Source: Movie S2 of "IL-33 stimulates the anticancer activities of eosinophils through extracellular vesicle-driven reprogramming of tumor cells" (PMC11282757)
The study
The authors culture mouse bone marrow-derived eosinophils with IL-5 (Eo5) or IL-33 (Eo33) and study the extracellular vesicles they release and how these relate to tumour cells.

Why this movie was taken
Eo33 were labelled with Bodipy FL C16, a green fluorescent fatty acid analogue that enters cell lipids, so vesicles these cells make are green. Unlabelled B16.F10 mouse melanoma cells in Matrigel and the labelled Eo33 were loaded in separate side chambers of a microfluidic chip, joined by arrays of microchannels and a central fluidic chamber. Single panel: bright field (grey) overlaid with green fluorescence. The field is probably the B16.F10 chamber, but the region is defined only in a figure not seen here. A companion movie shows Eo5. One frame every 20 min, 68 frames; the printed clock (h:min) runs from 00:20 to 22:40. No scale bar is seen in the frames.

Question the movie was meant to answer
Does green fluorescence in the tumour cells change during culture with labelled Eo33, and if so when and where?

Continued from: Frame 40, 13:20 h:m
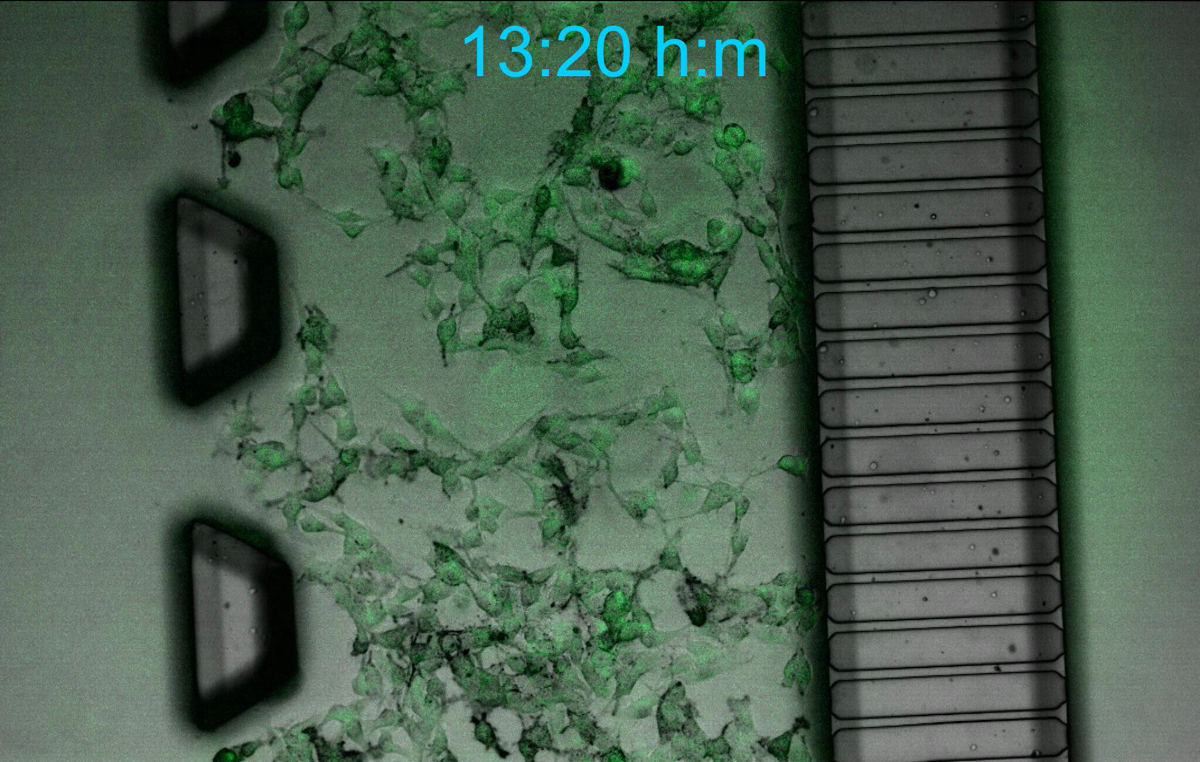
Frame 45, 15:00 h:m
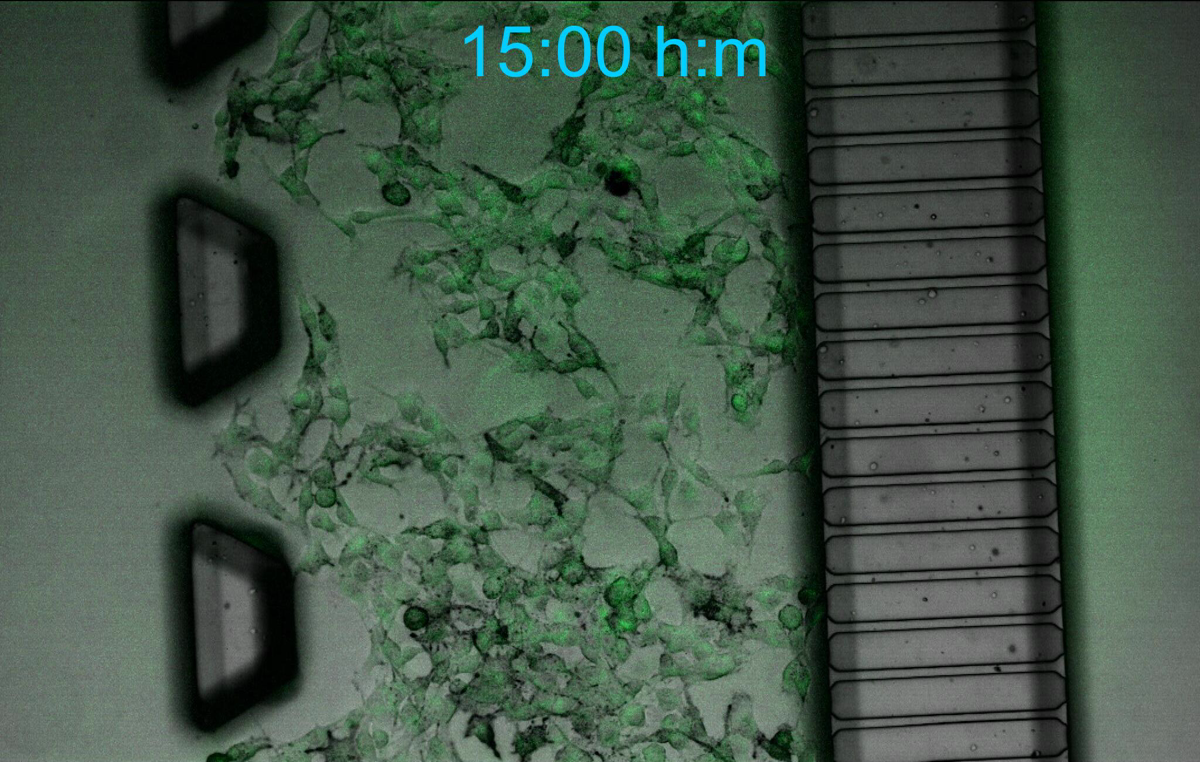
The melanoma cells are closing gaps in their network, probably by migration, adhesion and division together. The central group extends cells toward the strand below from 14:00 and bridges the gap by 14:40, while the thick labelled cluster below the black body flattens into a longer strand. The dark spiky cell stretches into a spindle, so it is alive and motile. New smooth, round dark cells appear in the lower sheet, beside the microchannels and, by 15:00, in the upper group; they are probably entering mitosis, but no split is visible yet.

Bodipy around the cells flickers but does not go away. The haze dips at 14:00, peaks at 14:40 and falls again, yet at 15:00 gel and open side still hold about twice their 12:20 signal, so label has stayed in the fluid. The cells' signal above the gel varies much less than the haze and shows no gain, so fresh uptake is not supported. The compartment beyond the microchannels stays the haziest on either side of the gel, leaving a reservoir there possible. The black body's bright edge comes and goes, favouring a neighbour pressed against it.

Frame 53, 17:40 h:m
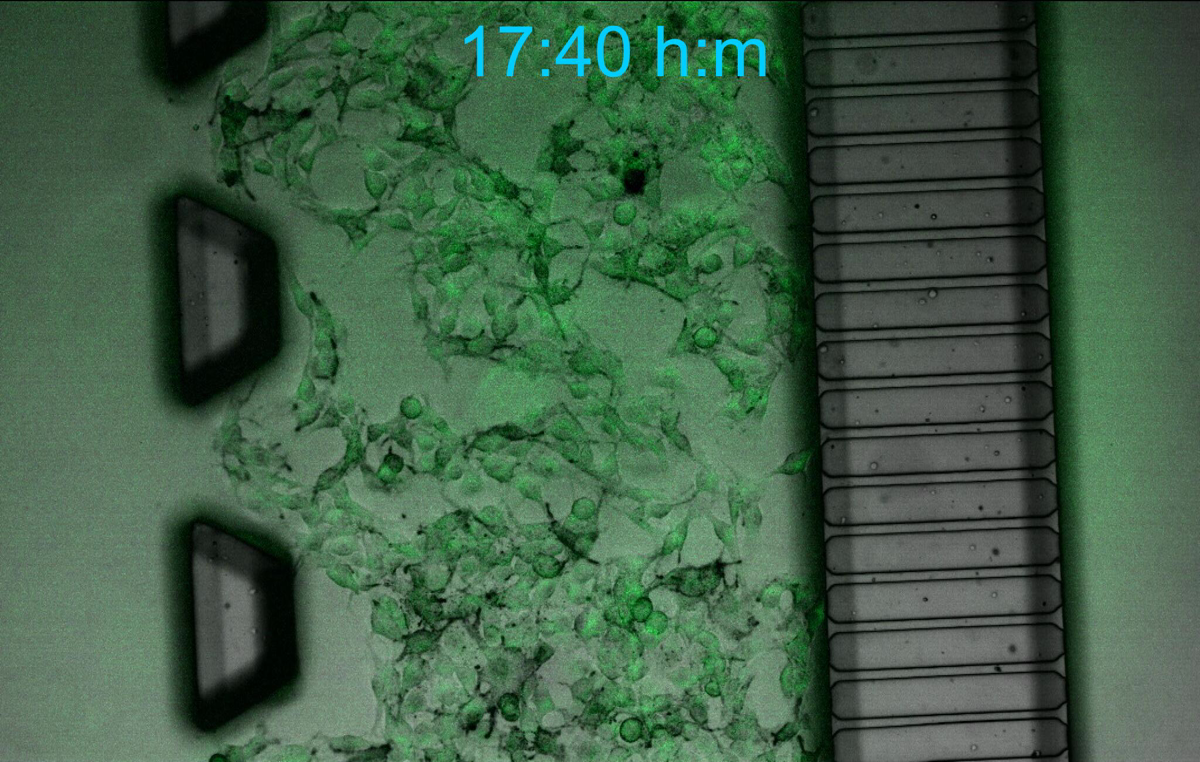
The melanoma cells are packing into a nearly continuous sheet in the lower part of the chamber, probably through division plus migration into the gaps. Cells fill much of the open gel below the central group, while a dark spindle cell shifts within the network and stays elongated, so it remains motile. The dark round cell near the upper post is no longer round by 16:00, and a round labelled cell below centre is apparently replaced by a small touching pair by 16:20. Both fit mitosis better than death. By 17:40 several more smooth, round, labelled cells dot the network, probably entering division.

Bodipy signal dips by 16:20, then about doubles through 17:40 in gel and open side and climbs further in the compartment beyond the microchannels. The cells' signal above the gel rises by only about a third. More label may therefore be reaching the fluid, but post interiors brighten in step, so part of the rise could be scattered light or a change in excitation, and net uptake is plausible but unproven. No eosinophil is recognisable, so the carrier remains unresolved.

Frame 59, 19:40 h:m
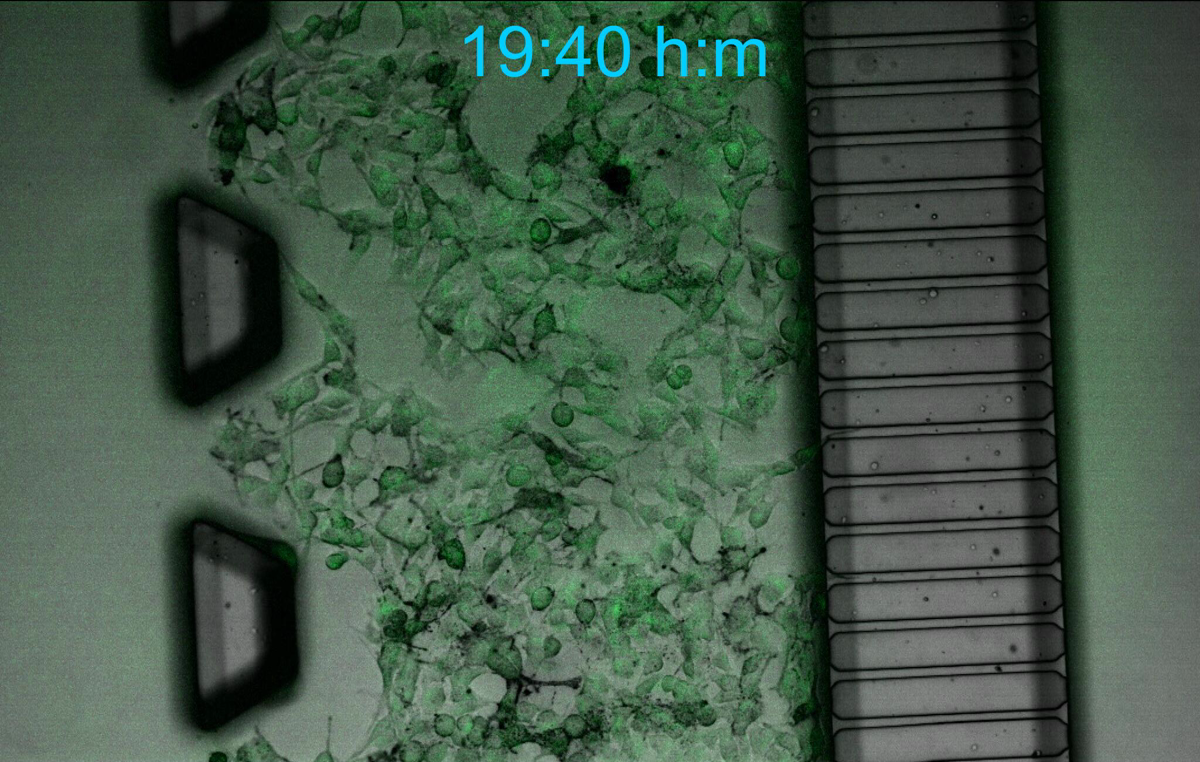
The melanoma cells are still multiplying and knitting their sheet together while holding Bodipy lipid. Two divisions fit well: a round labelled cell near the microchannels becomes a touching pair by 18:00, and another, just below the remaining central gap, does so between 19:20 and 19:40. Each pair stays labelled, so division probably shares retained lipid between daughters and dilutes it per cell. Other cells have rounded by 19:40, while spindle-shaped neighbours move into the narrowing gap between the central and lower groups.

The peak of label at 17:40 is brief, falling by about a quarter in gel and cells by 18:00, but it does not fall back to baseline: through 19:40 gel and open side keep more than twice their 12:20 signal. Label beyond the microchannels declines by more than a third from its 17:40 level by 19:40, so that compartment is no longer filling. The cells remain above the gel by a nearly constant amount, supporting retention but not net uptake.

The black body shifts slightly and stays unlabelled, probably dragged by moving neighbours. A small, compact labelled cell appears near the lower post by 19:20; its shape alone cannot tell a melanoma cell from an arriving eosinophil.

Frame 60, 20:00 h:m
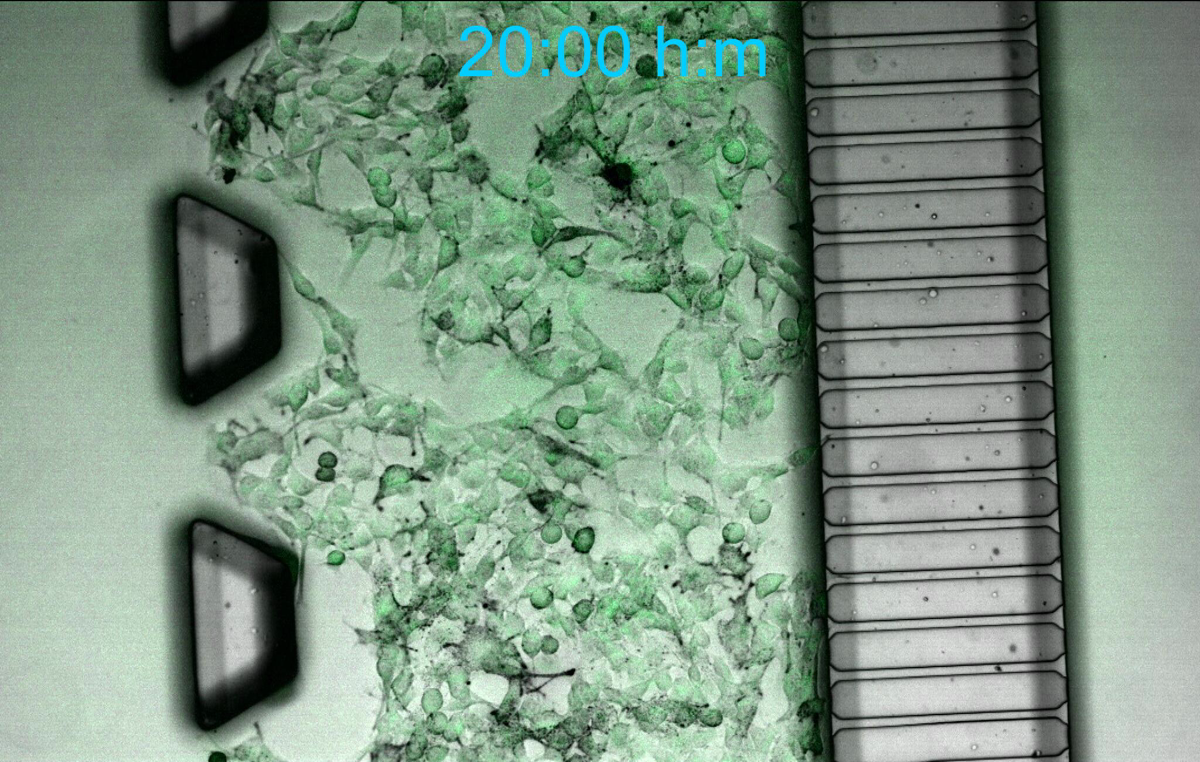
The melanoma cells keep dividing, and one probable mitosis fits within this 20 min step. Near the lower post, a dark, labelled, teardrop-shaped cell still tethered by a thin process gives way to two smooth, round cells pressed together. This is what cytokinesis should leave after a cell has rounded up on retraction fibres, and both halves keep some Bodipy, so retained lipid is probably shared between daughters. The labelled pair below the central gap is no longer distinct, probably because those daughters are flattening into the sheet. Other cells stay round, including one just below that gap, as expected of an unsynchronised, proliferating population.

A slender process now extends along the lower post, so cells at the edge still probe free space. The small compact labelled cell nearby barely moves, which weakly favours a rounded melanoma cell over a crawling eosinophil.

The whole field brightens, transmitted light included, so it is no evidence of new Bodipy delivery. The black body remains unlabelled.

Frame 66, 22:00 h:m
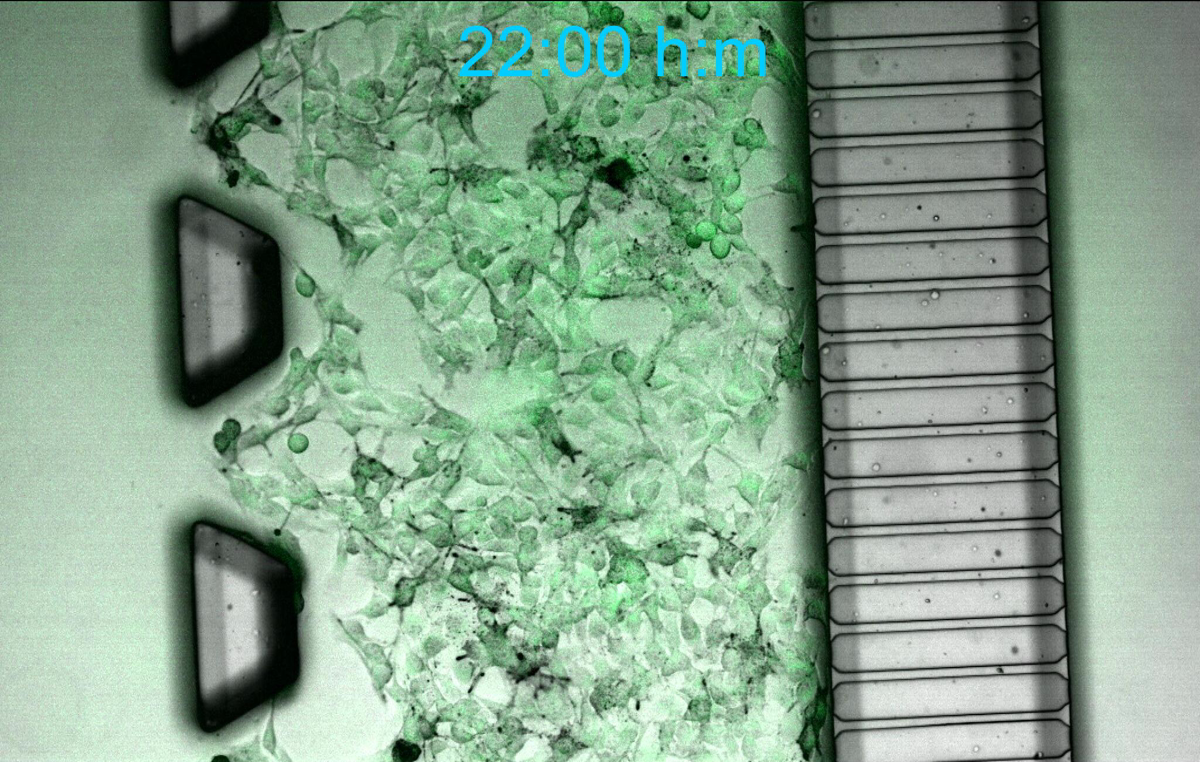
The melanoma cells are dividing and spreading into gaps, and two probable mitoses can be followed in dark cells, which may be pigmented. In the lower group, a cell rounds by 20:40, is two-lobed by 21:00 and flattens into elongated shapes by 21:40; near the open edge between the lower two posts, another is round at 21:40 and paired by 22:00. The round labelled cell below the central gap also becomes a pair by 20:40. Such rapid rounding, splitting and re-spreading argues against death. Cells move into spaces in the upper and central groups, though the main gaps stay open.

Bodipy looks stronger at 22:00 in the upper and central cells, but the gel haze rises too, so new uptake remains unproven. A tight cluster of round, brightly labelled cells stands out near the microchannels from 21:40; rounded or newly divided melanoma cells seem likeliest, but eosinophils cannot be excluded. The compact cell near the lower post is no longer distinct by 20:20, leaving its identity open.

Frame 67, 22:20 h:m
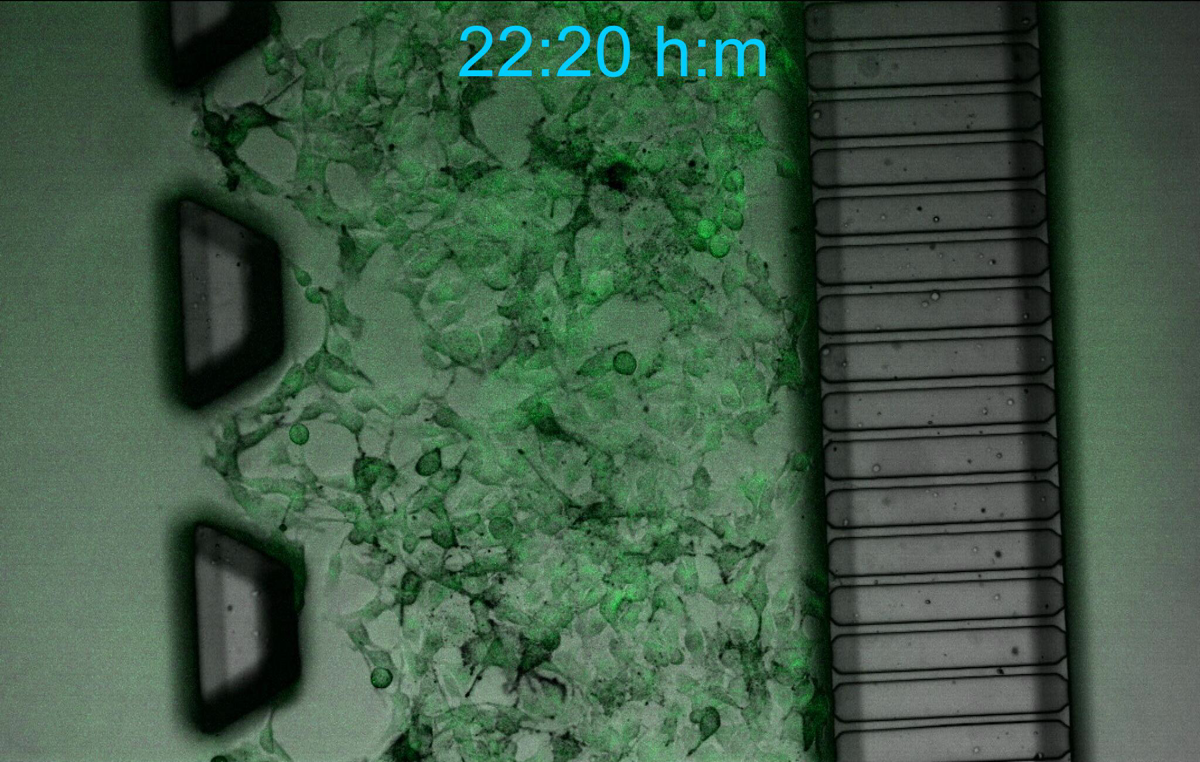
The melanoma cells are finishing some divisions and starting others, which keeps the sheet growing at its edge. The dark daughters paired at the open edge between the lower two posts have already lost their round shape and are drawn out into elongated cells gripping the network. Re-attaching within 20 min supports mitosis over death. Beside the middle post, one round labelled cell is replaced by two small touching ones that both keep Bodipy, so this is probably another division sharing lipid between daughters. A cell in the strand facing the lower post has rounded into a smooth ball, probably entering mitosis, while the round cell below the central gap remains undivided.

Bodipy still marks cells above the gel, but the whole field darkens, transmitted light included, so the drop is not evidence of lipid loss. The stronger signal at 22:00 likewise cannot be taken as uptake. The bright round cluster near the microchannels barely moves, which weakly favours melanoma cells over crawling eosinophils.

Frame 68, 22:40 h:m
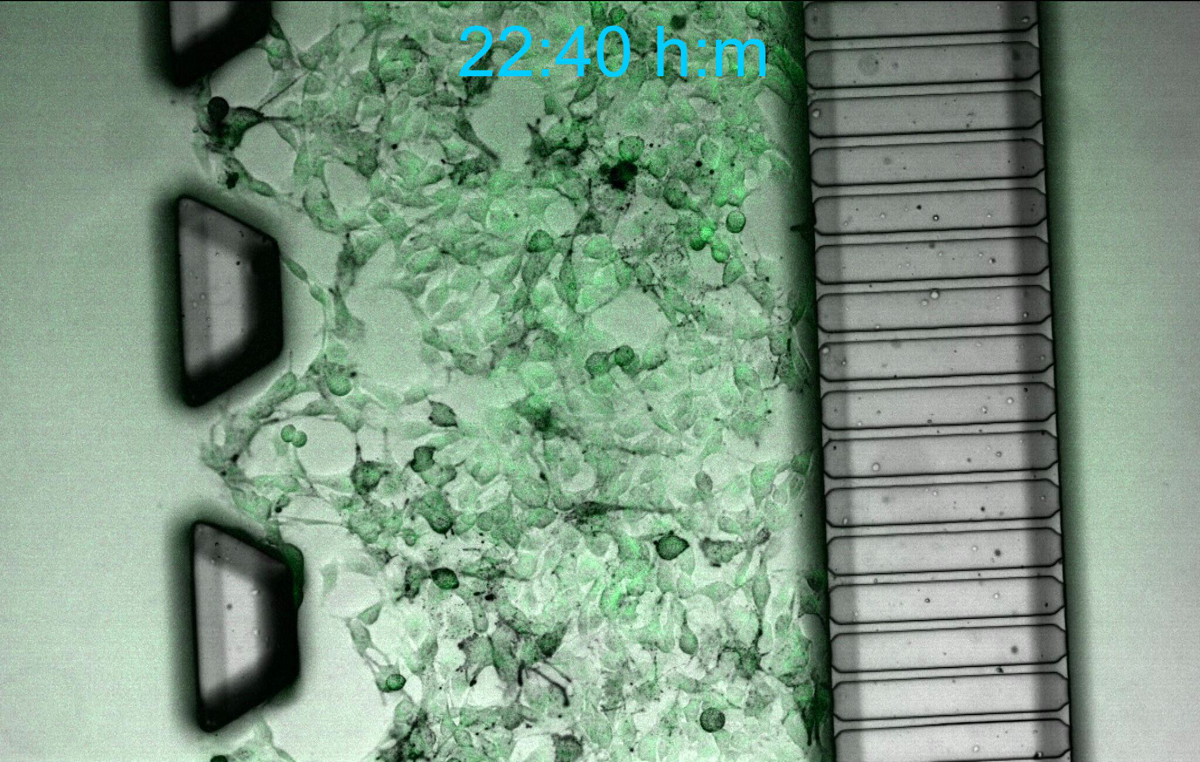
The melanoma cells are still dividing as the movie ends. The round cell in the gel gap between the lower two posts becomes two equal touching spheres, and the round cell below the central gap is now a pair. Both sets of probable daughters keep Bodipy, so division again appears to share retained lipid. The cell in the strand facing the lower post changes from a ball to an oval anchored by thin processes, but no clear split is visible. A dark teardrop cell low in the sheet has rounded up, probably entering mitosis. The small pair beside the middle post draws out, as daughters do when they re-attach.

The bright cluster near the microchannels loosens and dims relative to its neighbours, but its identity stays open. Transmitted light doubles while Bodipy hardly changes, so there is no evidence of new uptake.

Overall, the cells gained label above the gel in the first seven hours, lost part of that signal while spreading, then held the rest through growth. Label returned to the surrounding fluid after 12:20 without a matching, lasting gain in the cells. The frames cannot separate Eo33 vesicles from free or protein-bound dye.

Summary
Melanoma cells, presumably B16.F10, grip the Matrigel, take up Bodipy lipid and multiply while keeping part of it. At 00:20 they are mostly round and carry no evident signal. By 01:00 many extend short protrusions, probably integrin-linked actin probing the matrix. Label appears on the open side beyond the posts at 01:20 and at the microchannel wall by 01:40. At 02:20 the cells are still darker than the labelled gel. A few rise above it by about 03:20 and most by 05:00, with bright internal patches that could be endosomes, ER or lipid droplets. Their signal above the gel keeps growing until about 07:00 while the gel label falls, so lipid is trapped in or on them. They then spread, join into a network by 09:20 to 12:20 and form a nearly continuous lower sheet by 17:40, through migration, adhesion and probable divisions that continue to 22:40. Their signal above the gel drops by roughly 40% from its peak by 12:20, plausibly from thinning, dilution by division, bleaching or metabolism, then stays nearly level. From 12:40 label returns to gel and open side and lasts: with strong flicker, the gel holds about twice its 12:20 signal or more for most of the remaining time. The sudden brightening at 20:00 is transmitted light.

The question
Yes: the tumour cells gain Bodipy signal above the gel between about 03:20 and 07:00, near posts and microchannels alike, and keep part of that excess to the end. Compare 02:20, with cells darker than the gel, with 07:00, when they clearly exceed it. The movie answers when and where for this first gain, but only partly afterwards: the later rise is mainly in the surrounding fluid, and the cells' excess shows no lasting increase. It does not show the cause: no eosinophil or single vesicle is recognisable, and free or protein-bound dye could label cells similarly. No dye-only or unlabelled-eosinophil control is shown. In the companion Eo5 movie label arrives later, around 03:00, and the cells' excess keeps rising until about 14:20 to roughly twice the Eo33 peak, so timing and amount differ between the two runs; cell density differs too, so one movie each cannot assign this to eosinophil type.

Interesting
1. Label crosses the gel in about 40 min, entering from the open side well before cells brighten. Vesicles of about 200 nm, diffusing near 1 square micrometre per second in water (PMC11526431), would need many hours, so a soluble carrier or flow fits better. Confidence is moderate for direction and low for carrier, since the distance is judged by cell size. Test vesicle-depleted medium, dye-albumin and purified vesicles, with flow-tracing beads.

2. Cells hold their signal while the haze around them flickers by a quarter or more, and the return of label after 12:20 does not raise it lastingly. The first label may have been in a form cells take up more readily, or uptake may be balanced by loss and dilution. Confidence is moderate for the observation, low for the cause. Test by adding fresh labelled medium at 12 h and imaging confocally. The black body also stays essentially unlabelled, so uptake may need living cells, or dense melanin may hide the signal; a viability dye and pigment-free cells would tell.

3. Round labelled cells become labelled pairs, as below the central gap by 22:40, suggesting that daughters inherit lipid. Confidence is moderate for division and low for equal sharing. Test with a nuclear marker, confocal tracking and total signal per daughter after label washout.

